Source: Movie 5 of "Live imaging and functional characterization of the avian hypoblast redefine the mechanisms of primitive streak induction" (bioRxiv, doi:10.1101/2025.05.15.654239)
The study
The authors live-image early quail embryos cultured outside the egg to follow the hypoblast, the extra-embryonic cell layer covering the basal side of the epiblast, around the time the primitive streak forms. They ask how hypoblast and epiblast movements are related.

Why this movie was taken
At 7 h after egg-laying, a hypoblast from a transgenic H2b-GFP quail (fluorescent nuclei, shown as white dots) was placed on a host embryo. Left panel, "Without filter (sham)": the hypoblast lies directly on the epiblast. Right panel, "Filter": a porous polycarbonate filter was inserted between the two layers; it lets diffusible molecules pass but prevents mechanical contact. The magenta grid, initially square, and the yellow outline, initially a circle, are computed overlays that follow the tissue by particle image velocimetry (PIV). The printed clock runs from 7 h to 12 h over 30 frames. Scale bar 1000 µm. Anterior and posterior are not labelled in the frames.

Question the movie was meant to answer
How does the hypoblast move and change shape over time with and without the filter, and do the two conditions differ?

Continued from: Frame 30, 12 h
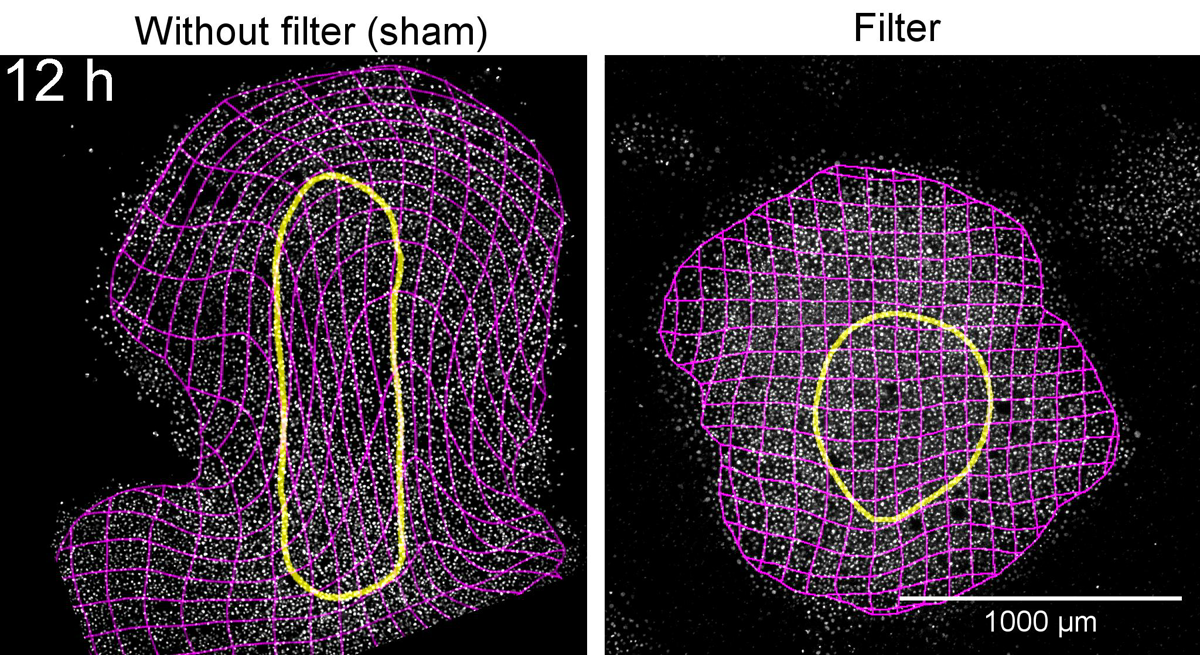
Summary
The hypoblast deforms like a sheet carried by its neighbour. In contact with the epiblast, its tracked disc, about 570 µm across at 7 h, becomes egg-shaped by 8 h and a waisted strip before 10 h. Until then it converges and extends. From 10 to 12 h it keeps extending, without slowing and without narrowing further, reaching about 1500 µm by 450 µm. The flanks bend into a waist and the lobes swing outward. This is the pattern expected over an epiblast with two counter-rotating flows and an extending midline. The host epiblast is unlabelled here, so its flow is inferred. In another movie of this study where both layers are followed, the epiblast grid draws toward a midline over the same hours and hypoblast cells travel with it, drifting relatively little.

Behind the filter, the hypoblast stays nearly round until about 10 h, then bulges slowly at one end. By 12 h it is about 1.2 times as long as wide, against about 3.3 in contact. The whole sheet still enlarges by about 23%, so area expansion probably needs no contact with the epiblast. The directed, large-scale movement probably comes from adhesion or shared matrix linking the two layers.

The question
The conditions differ strongly. In contact, the hypoblast lengthens about 2.6-fold, narrows by about a fifth and bends with paired lobes. Behind the filter, it lengthens by about 20%, barely changes width and mostly spreads. The difference is visible at 8 h and unmistakable at 10, 11 and 12 h, compared with 7 h. The movie answers the descriptive question clearly for this pair of grafts. It only partly answers the causal one: contact appears necessary, and diffusible signals insufficient, for directed deformation. The epiblast is unseen, each condition has one graft, and the filter might change cell traction or host movement. Part of the sham sheet also leaves the field, and a few time points seem to be missing from that series, so short-lived bursts there should not be trusted.

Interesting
1. The hypoblast in contact increases its tracked area about 2.3-fold, mostly after 8 h, while convergence stalls shortly before 10 h. Nuclear density inside falls by only about a quarter, so spreading alone does not explain the gain. Cells may divide, be joined by others or come into view, or the tracked outline may slip. I am moderately sure of the gain, because focus changes disturbed tracking. Following individual nuclei with a membrane marker, in z-stacks, would test this.

2. Behind the filter, isolated hypoblast islands loosen and spread from 7 to 12 h, and cells appear beyond the main sheet's tracked margin. This suggests intrinsic, undirected motility and some grip on the filter. I am fairly sure of the spreading, less of its cause. Grafts on filters without a host, with or without Rac or Arp2/3 inhibition, would test it.

3. Nucleus-poor gaps fill about 8% of the contacting disc from 8 h to the start of 9 h, then largely vanish within about half an hour. The sheet may open under tension and reseal. However, faint nuclei show in some gaps, and the background outside the graft brightens and fades with them, so a focus change is at least as likely; my confidence in tearing is low. Membrane imaging in z-stacks, with laser cuts to measure tension, would distinguish these.

